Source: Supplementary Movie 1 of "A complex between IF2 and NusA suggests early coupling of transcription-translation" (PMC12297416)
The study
The authors track single molecules of bacterial translation initiation factors and of initiator tRNA in growing Escherichia coli, to measure how they diffuse and how often and how long they bind ribosomes.

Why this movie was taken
It is example raw and analysed data for initiation factor IF1. Wild-type E. coli carry a plasmid making a few copies of HaloTag-IF1, labelled with the dye JFX549, and grow as a mini-colony on an agarose pad at 37 °C. Top panel: fluorescence (bright spots are labelled molecules), 5 ms camera exposure with a 3 ms pulse of 546 nm laser per image. Middle: phase contrast image used to find the cells. Bottom: fluorescence with cell outlines (orange) and computed tracks, coloured by a two-state diffusion model: cyan slow, magenta fast. Tracks are built in a cell only once it shows no more than one detected spot. There are 459 frames; no clock or scale bar is printed.

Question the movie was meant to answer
How do single HaloTag-IF1 molecules move inside living cells, and do they change between slow and fast motion?

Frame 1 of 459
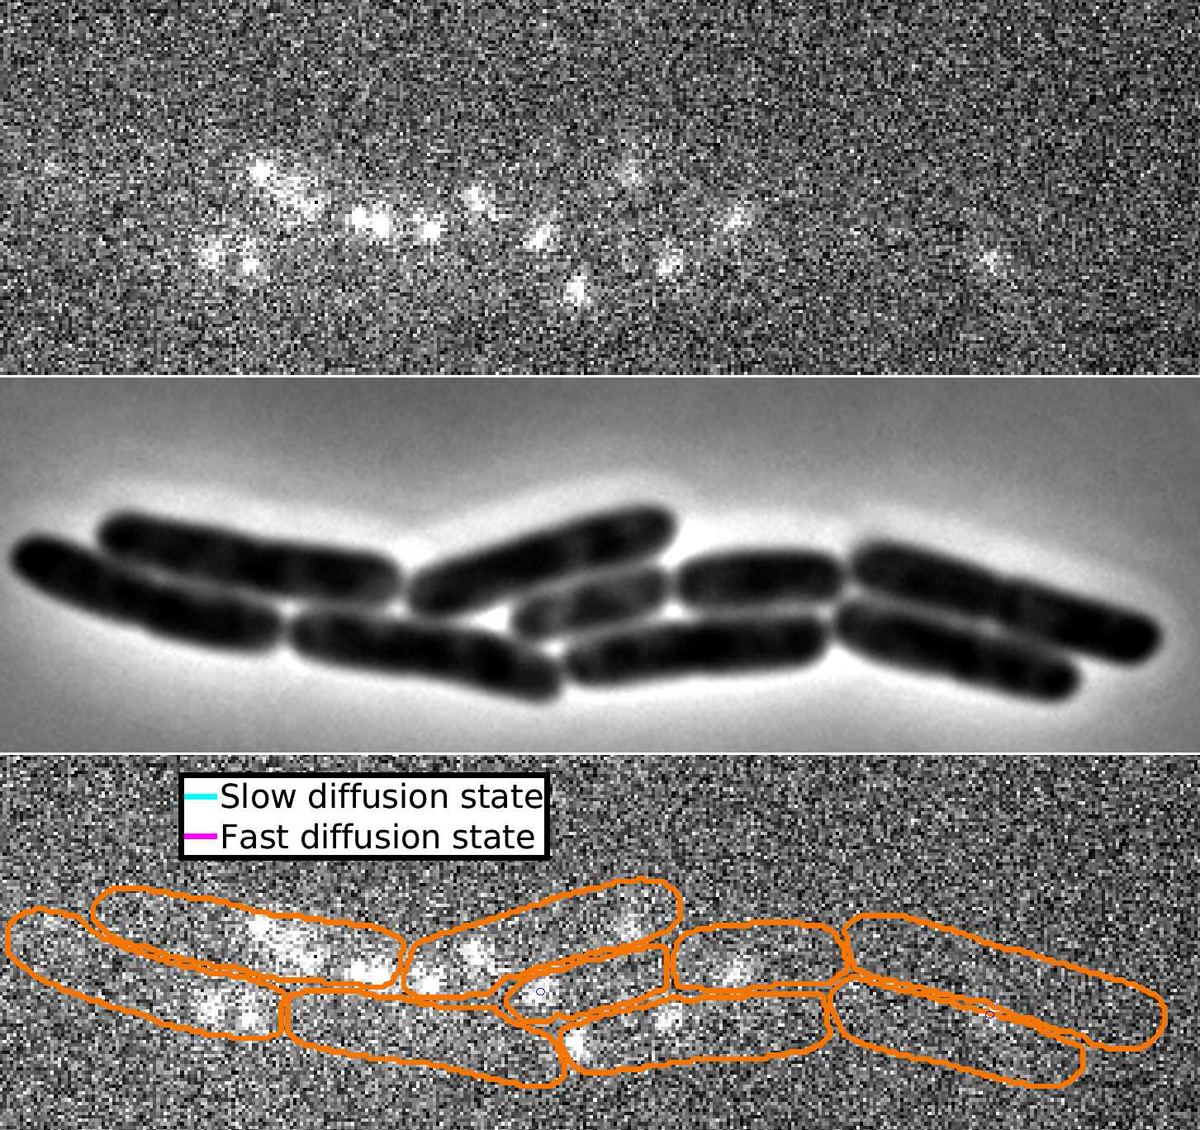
These *E. coli* are translating constantly, and each new protein starts when a 30S ribosomal subunit gathers mRNA, initiator tRNA and the factors IF1, IF2 and IF3. From other work (PMC4611024), IF1 is a tiny protein that sits in the 30S A site, helps the other factors select the initiator tRNA, and leaves around the time the 50S subunit joins. A free HaloTag-IF1 should cross the cytoplasm quickly, while one bound to a 30S complex, nearly a megadalton and often on mRNA, should move slowly. Switching between slow and fast motion could therefore report binding and release, though that link is an inference from mobility.

The mini-colony has nine closely packed rods, one short and paler in phase contrast, and the upper right-hand cell appears pinched near its middle, so it is probably dividing. About a dozen bright spots mark labelled IF1, unevenly shared: the upper left cell holds several, its lower right neighbour almost none. This probably reflects chance differences in expression and labelling; unlabelled native IF1 is invisible. Most occupied cells hold too many molecules to follow individually, so bleaching must thin them first. Two cells already have a single marked spot: the short cell, and the lower right-hand cell, where a faint IF1 lies beside the wall shared with its neighbour. One 3 ms snapshot cannot show whether either molecule is bound or free.

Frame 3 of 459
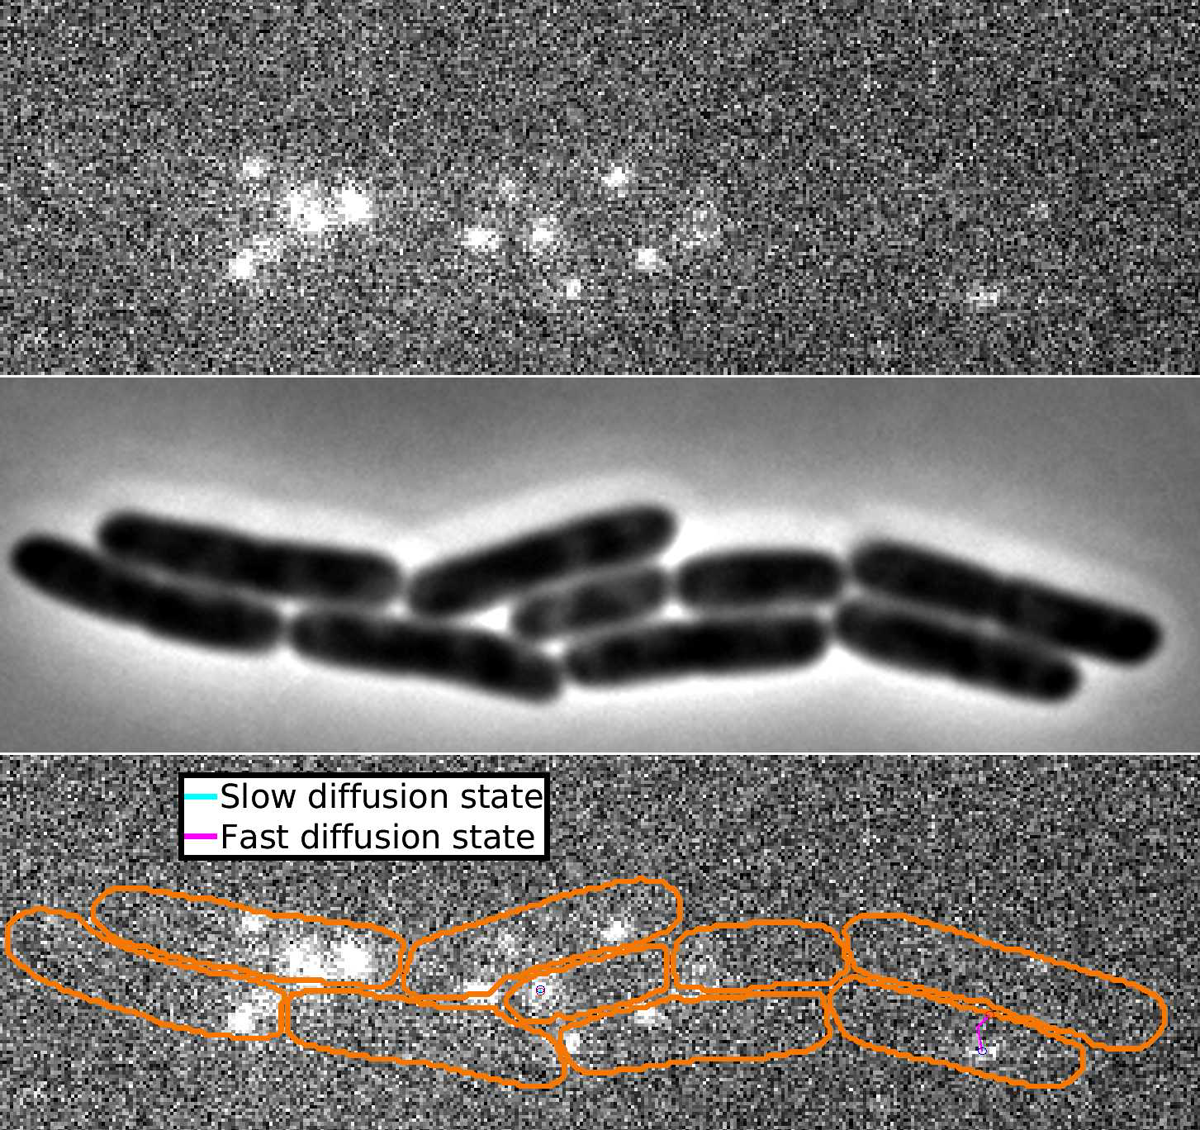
Two labelled IF1 molecules already behave differently. In the lower right-hand cell, a lone IF1 starts beside the wall shared with its neighbour and crosses about half the cell's width in two steps. The model calls this stretch fast, as expected for IF1 off the ribosome and exploring the cytoplasm in search of a 30S subunit.

In the short, pale cell, the IF1 spot stays almost in place over the same three images, and its dot-like track is already drawn as slow. It could be held on a 30S complex, but three positions are too few to trust that label. A molecule stuck elsewhere, or free dye that has settled, would look the same, and this cell's pallor makes me cautious about its physiology.

In the crowded cells, IF1 spots shift, merge and smear. In the cell just right of the short one, the compact spot turns diffuse, probably because that molecule moves appreciably during the 3 ms pulse.

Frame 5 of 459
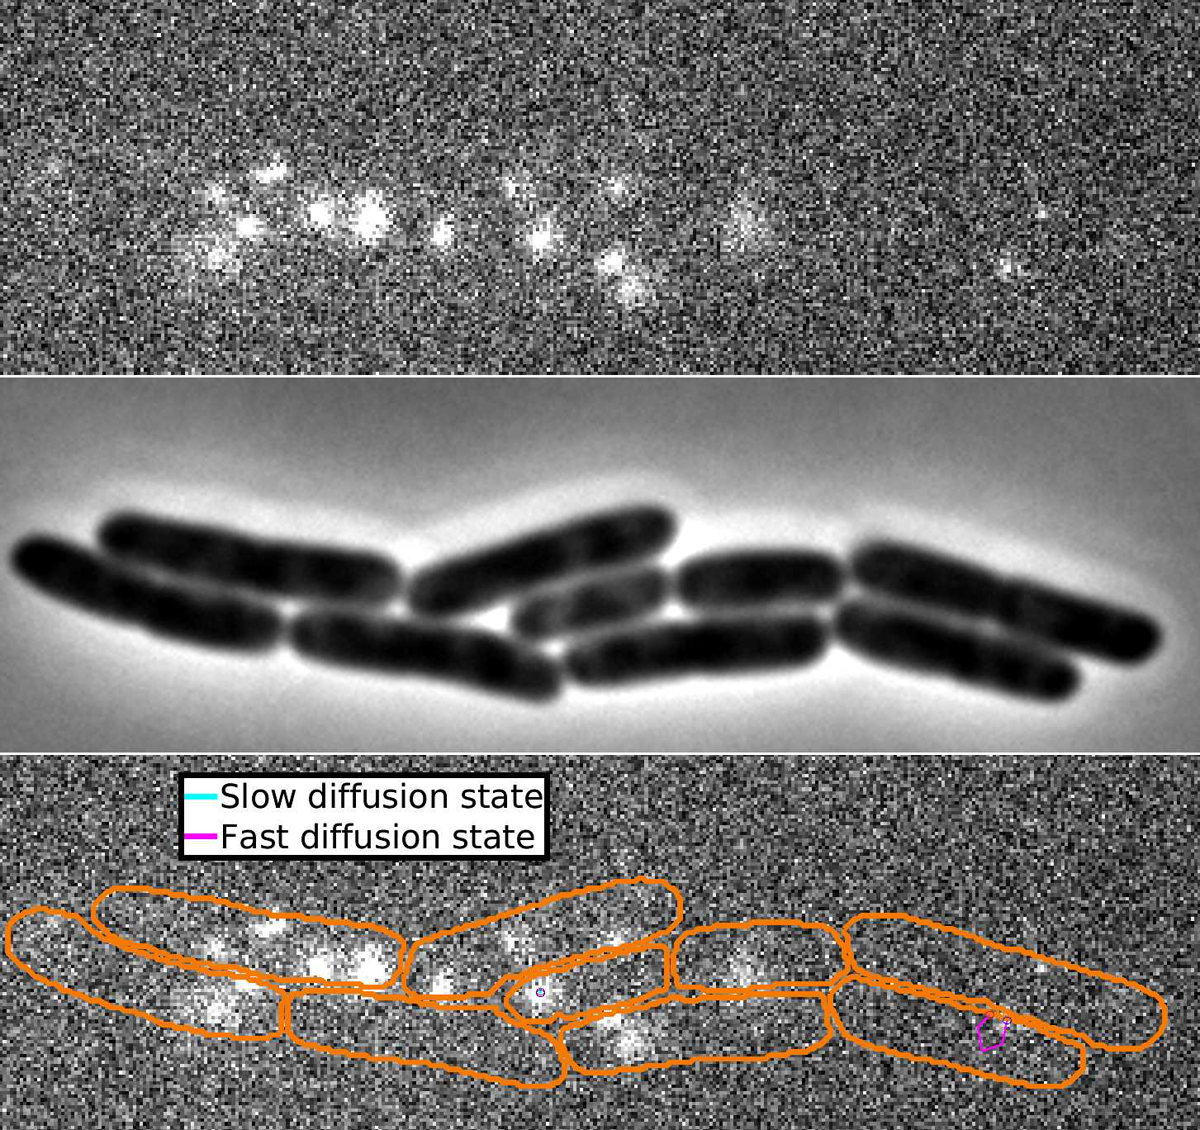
The fast IF1 in the lower right-hand cell is wandering rather than travelling to a destination. From mid-width it turns and heads back toward the wall where it started, closing a small loop that the model still calls fast. Such reversals fit random diffusion of an unbound factor, with no sign yet of capture by a 30S subunit.

The IF1 in the short cell has now held its place over five images, moving so little that its track is only a dot, drawn as slow. That strengthens the case for attachment to something large, perhaps a 30S complex on mRNA, but immobile aggregate or stuck dye remains possible.

In the cell to its right, the diffuse IF1 signal shifts toward the cell's middle yet stays smeared, supporting fast movement during each pulse. In the cell below, two IF1 molecules come so close that their identities could be swapped, which is why tracking waits for bleaching.

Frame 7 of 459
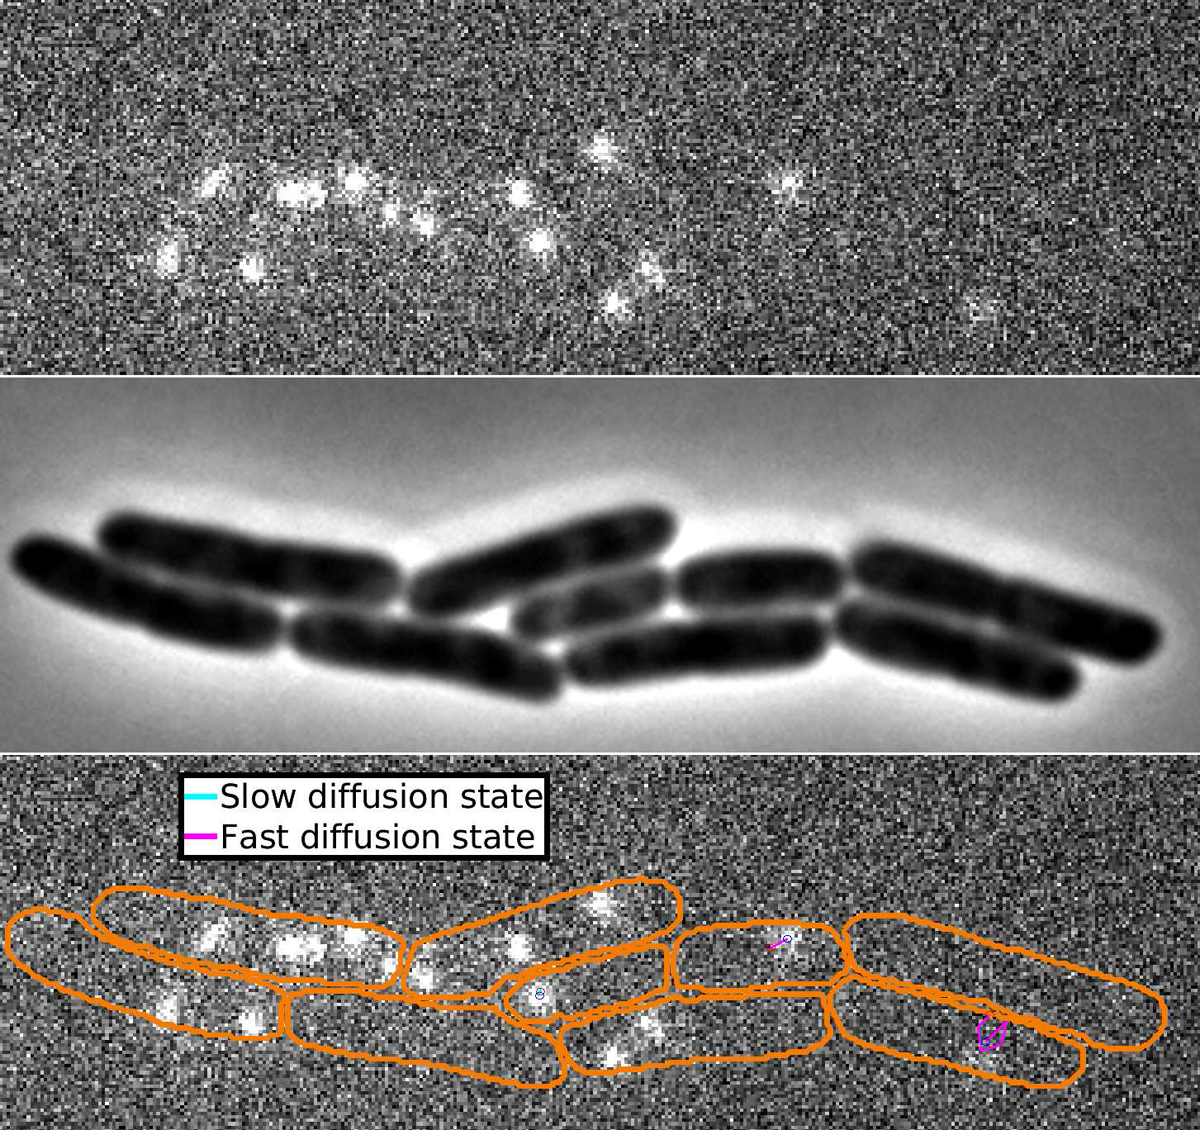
A second IF1 now joins the fast class. In the cell to the right of the short one, tracking begins and the molecule makes one long step toward the cell's upper wall and far end, as an IF1 off the ribosome would. Its spot is more compact than the earlier smear, so that smear, which I read as a single fast molecule, may have been two molecules overlapping, one of which then bleached or left focus.

The IF1 in the lower right-hand cell recrosses territory it has already visited, and its faint signal now lies back across the cell from the shared wall. Its track is still fast, with no sign of capture by a 30S subunit.

The short cell's IF1 remains compact and in place, so it is still held to something large, whose identity mobility alone cannot reveal. In the cell below, the two IF1 molecules merge and then part, and which is which can no longer be known.

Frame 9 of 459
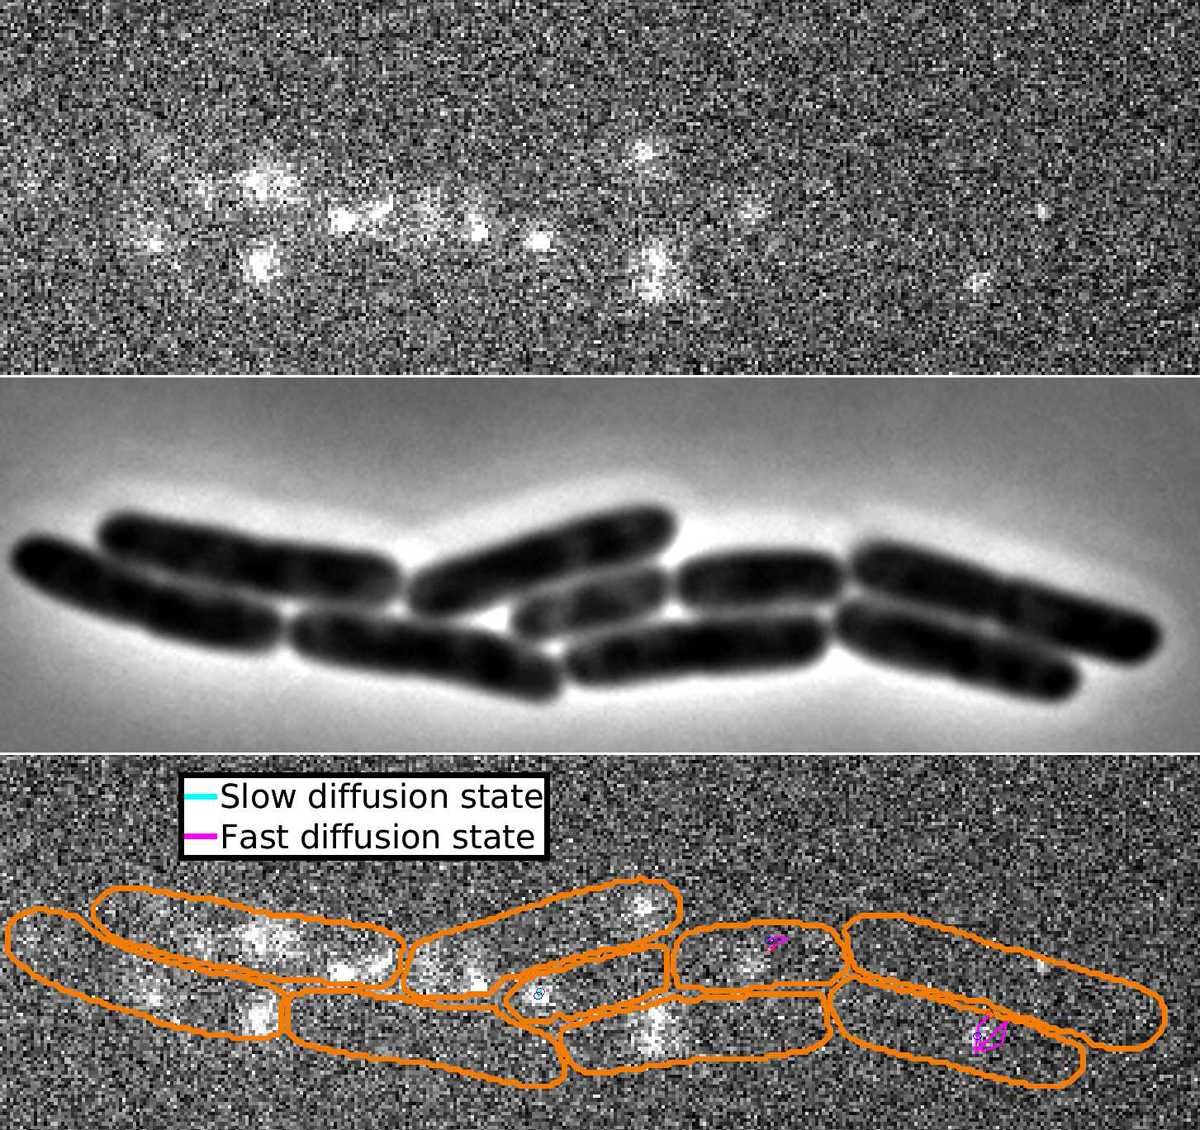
Fast IF1 does not cover the same distance in every interval. In the cell to the right of the short one, the IF1 first takes a short step and its spot sharpens. It then becomes faint and spread out nearer the cell's middle, and the track does not yet reach this signal. That brief pause could be a fleeting ribosome encounter, but random diffusion also produces short steps, and the model still calls the track fast.

In the lower right-hand cell, IF1 drifts back over its old path in smaller steps, with no switch to the slow class.

In the cell above the short one, the IF1 near the far pole smears and then sharpens closer to that pole, so sharpness in one image is weak evidence of binding. The two molecules in the cell below blur together across its width.

The short cell's IF1 stays put, the only tracked molecule consistently behaving as if attached. A small spot at the upper right-hand cell's edge has appeared in the same place in most images since frame 3, so it is not random noise; an immobile dye molecule, perhaps stuck outside the cytoplasm, fits best.

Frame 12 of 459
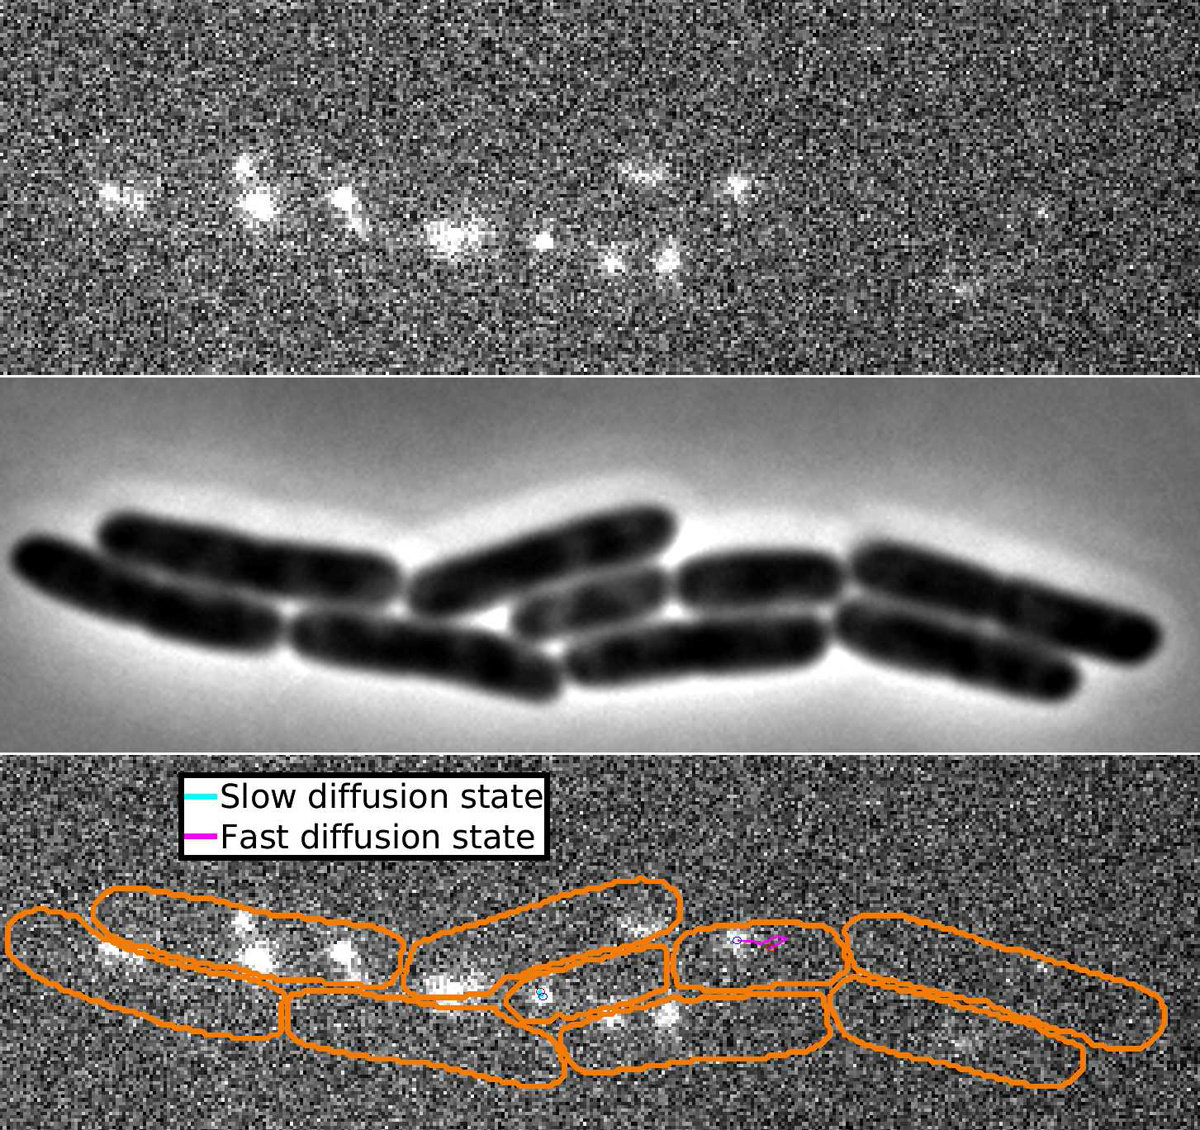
Random diffusion now carries the fast IF1 in the cell to the right of the short one along the cell's length. It reverses from the far end and makes a longer run toward the near end. The track stays fast although the spot is compact at the end, so there is still no sign of lasting capture by a 30S subunit.

In the lower right-hand cell, IF1's track ends without a slow phase. A faint, spread signal remains, so the molecule was probably blurred or out of focus rather than bleached.

In the lower left cell, IF1 signal leaves the right-hand pole region and gathers around mid-cell within three images. Displacements this large suggest unbound IF1, though the molecules' identities are uncertain. A spot also lights for one image at the opposite, outer pole and may be a separate molecule. The two IF1 molecules below the short cell separate again.

The short cell's IF1 remains anchored over twelve images. The small spot in the upper right-hand cell is also still in place, as expected for stuck dye.

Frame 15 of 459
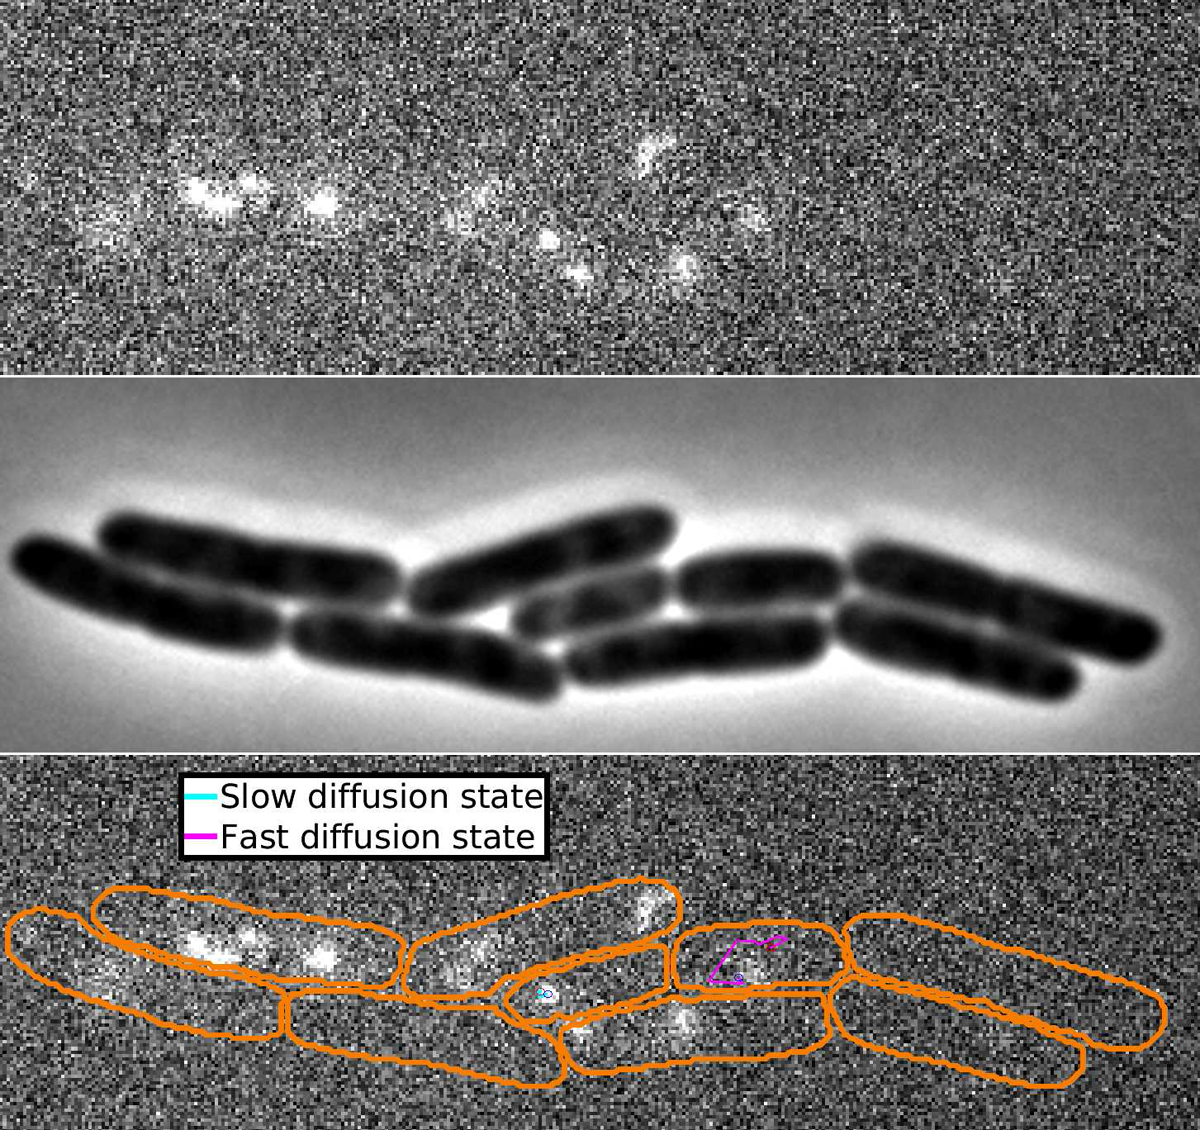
Fast IF1 keeps changing direction at random, still without a capture the model would call slow. In the cell to the right of the short one, the molecule crosses to the lower wall, then turns back along it toward mid-cell. Its spot is compact near that wall but smeared one image later, so whatever sharpened it did not last.

The short cell's IF1 shifts only slightly, and its tiny track is still drawn as slow. That suits attachment to a large complex with a little local movement, though localisation error could explain the shift.

In the cell above, the broad signal near the near pole separates into two molecules, sharpens, then blurs. In the cell below, the two IF1 molecules move apart, one toward the pole.

The lower right-hand cell's faint signal is now undetectable, through bleaching, defocus or blur. The small fixed spot in the upper right-hand cell is also gone after about ten images, so that dye probably bleached or blinked off.

